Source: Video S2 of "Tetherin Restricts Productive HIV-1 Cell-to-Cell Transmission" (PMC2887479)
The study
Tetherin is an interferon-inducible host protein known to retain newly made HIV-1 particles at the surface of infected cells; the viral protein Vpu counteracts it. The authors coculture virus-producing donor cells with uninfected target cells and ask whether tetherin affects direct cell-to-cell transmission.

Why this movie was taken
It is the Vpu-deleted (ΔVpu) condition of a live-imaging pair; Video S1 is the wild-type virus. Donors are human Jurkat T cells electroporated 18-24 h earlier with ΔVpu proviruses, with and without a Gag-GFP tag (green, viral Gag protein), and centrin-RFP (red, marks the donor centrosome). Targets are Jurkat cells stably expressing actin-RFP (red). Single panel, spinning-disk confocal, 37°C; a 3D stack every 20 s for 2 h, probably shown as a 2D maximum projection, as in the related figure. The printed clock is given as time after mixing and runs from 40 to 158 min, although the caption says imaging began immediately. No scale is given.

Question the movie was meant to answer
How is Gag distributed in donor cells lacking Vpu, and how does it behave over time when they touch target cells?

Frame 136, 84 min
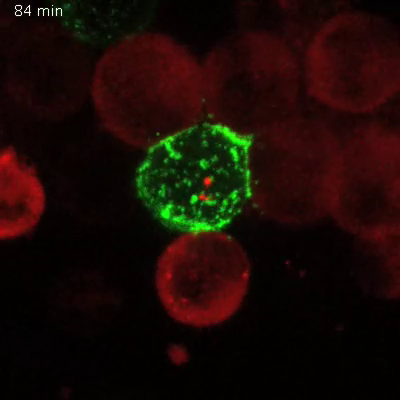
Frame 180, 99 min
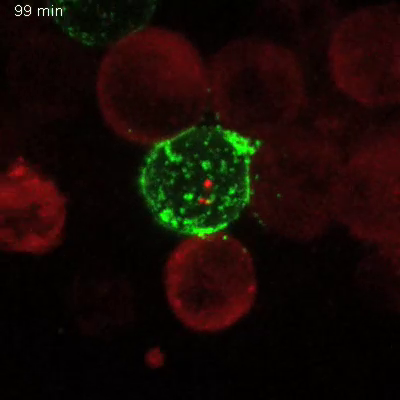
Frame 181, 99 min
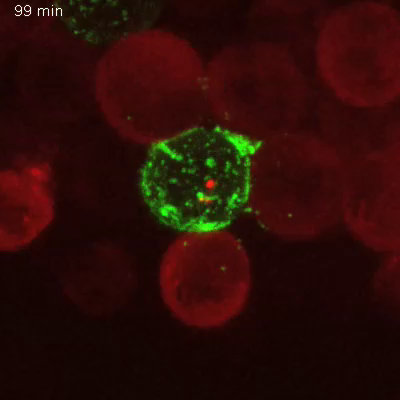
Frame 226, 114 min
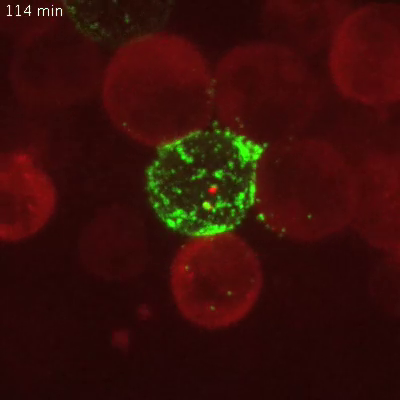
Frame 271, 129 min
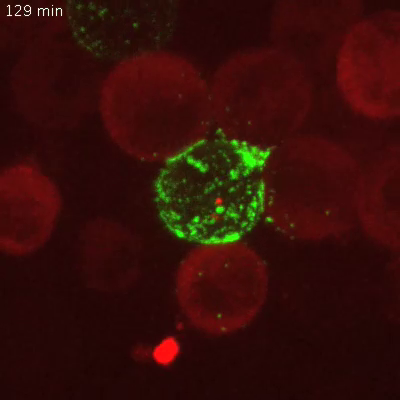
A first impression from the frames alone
A compact Gag body stays beside the centrin spots for over an hour and shifts from the lower to the upper one. Seen: from about frame 134 a bright, round Gag body lies beside the lower centrin spots. It overlaps them near frames 226-236, sits between the two sets by frames 257-271, and lies just below the upper spot from about frame 277 to the end. Coincident signal at the upper spot also appears briefly (frames 154, 288). The notes treat the overlap at 114 min as projection, but repeated proximity through donor reshaping and the recording break is harder to dismiss as one chance overlap. Known: tetherin-retained virions can be endocytosed, and late endosomes gather near the centrosome. Inference: the body may be a pericentrosomal compartment holding retained virus, which would mean not all bright Gag here is surface virus. A surface patch above or below the centrosome is still possible, and identity across the break is assumed.

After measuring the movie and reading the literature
Drifting HIV Gag patch crosses centrosome in projection
In one infected cell, a bright clump of HIV Gag protein that seems to sit beside the centrosome began far from it, drifted over it along with most other Gag clumps, and was not tied to it more tightly than they were, so the pairing is most likely two depths overlaid in a flattened image.

What cannot be tested comes first: the movie is a flattened stack, so whether this Gag lies on the surface or inside is not measured. Everything concerns one body in one donor cell.

The body is real. It is compact, keeps its brightness, and passes from beside the lower centrin group, across it, to just under the upper spot. But it did not arise there. Linked in all 360 frames, with identity across the recording break assumed, it started on average 36 px from the upper spot and 29 px from the lower group, in a donor about 110 px wide. It was truly close only from frame 181 to 295, touched the upper spot at 287-291, and moved off by 296 beside another patch. The flash on the upper spot at 154 is another, dimmer speck.

Is it attached? Three measurements say no. Its distance to centrin varied as much as that of other interior clusters: eighth smallest spread of 11, then of 12. Its approach was shared: 17 of 20 other Gag tracks drifted the same way relative to centrin during 181-290, and 10 drifted farther. And it moved more loosely against the upper centrin spot than the two centrin groups moved against each other, 2.6-6.8 px against 1.1-2.0 px. Part of that looseness is a common shift between all Gag and the red channel, from colour timing or rolling. With it removed, the body is still looser than the centrin pair, and at most lags in most windows no tighter than typical Gag.

Some measurements lean the other way. After the break, raw motion does not separate centrin from other Gag. While the body was nearest, 226-295, only 5 of 18 Gag tracks were tighter to centrin at a 10-frame lag. From 277 on, a bright spot was always within 15 px, which only 5 of 35 rotated positions matched. A late-arriving internal compartment therefore keeps about one chance in seven.

The wild-type donor, the only other one with centrin, has no such bright body, though small puncta linger near its centrosome. ΔVpu repetition is untested.

The paper says large ΔVpu patches originate from all regions of the plasma membrane and reach contacts, and Figure 3d prints this body on the lower centrin at 115 min in a maximum projection, without comment. Lateral movement of Gag patches on T cells is published (PMC2965768). The best reading is an ordinary mobile Gag patch made striking by projection; that it lies on the surface is inferred.

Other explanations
(a) Pericentrosomal compartment holding retained virus throughout: about 4%. Against: distant start, 20-35 px from upper centrin in 113-180, and in 134-180 at lag 10 all 12 of 12 interior Gag tracks were tighter after correction.
(b) Internal Gag compartment that reaches the centrosome late: about 14%. For: best coupling at 226-295, proximity uncommon in rotated controls after 277. Against: 17 of 20 other tracks drift the same way, motion 1.5-3 times looser than the centrin pair, departs at 296. No depth or endosome marker.
(c) Different bodies before and after the break: about 3%; amplitude and place match, but the gap cannot be closed. The post-break findings do not need identity.
(d) Colour bleed-through or tracking artefact: about 1%; the body is green and separate from red in most frames, yellow only on overlap.

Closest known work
Nearest: PMC2965768 (opened by keyword): Gag patches on unpolarised T cells move laterally on the plasma membrane and gather at the uropod; Gag copolarises with the MTOC. Same: mobile surface Gag patches, Gag near the MTOC at the level of cell polarity. Different: Vpu/tetherin not the variable, no single body followed past centrin. Left as new: nothing established, only this one projected overlap.
PMC2887479 (source; opened): same movie, mobile ΔVpu surface patches.
PMC2754425 (opened by keyword): states the model that tethering triggers endocytosis; cites Neil 2006, not opened.
PMC3017029 (opened by keyword): tetherin and ΔVpu cell-to-cell transfer; no centrosome result in the passages seen.
PMC6334456 (opened by keyword): no match for patch, lateral or centrosome terms.
PMC2267008 (abstract only): Gag trafficking in macrophages.

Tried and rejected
Steady Gag-centrin distance as evidence of anchoring: rejected. Frame 154 as the same body: rejected. First tracker slipped before about frame 100 and after 290; replaced by linking all spots. Raw co-motion with other Gag as proof of surface position: downgraded, because a common Gag-against-red shift accounts for much of it. Duplicate frames: none. Lower centrin is too faint after about frame 300 to use.

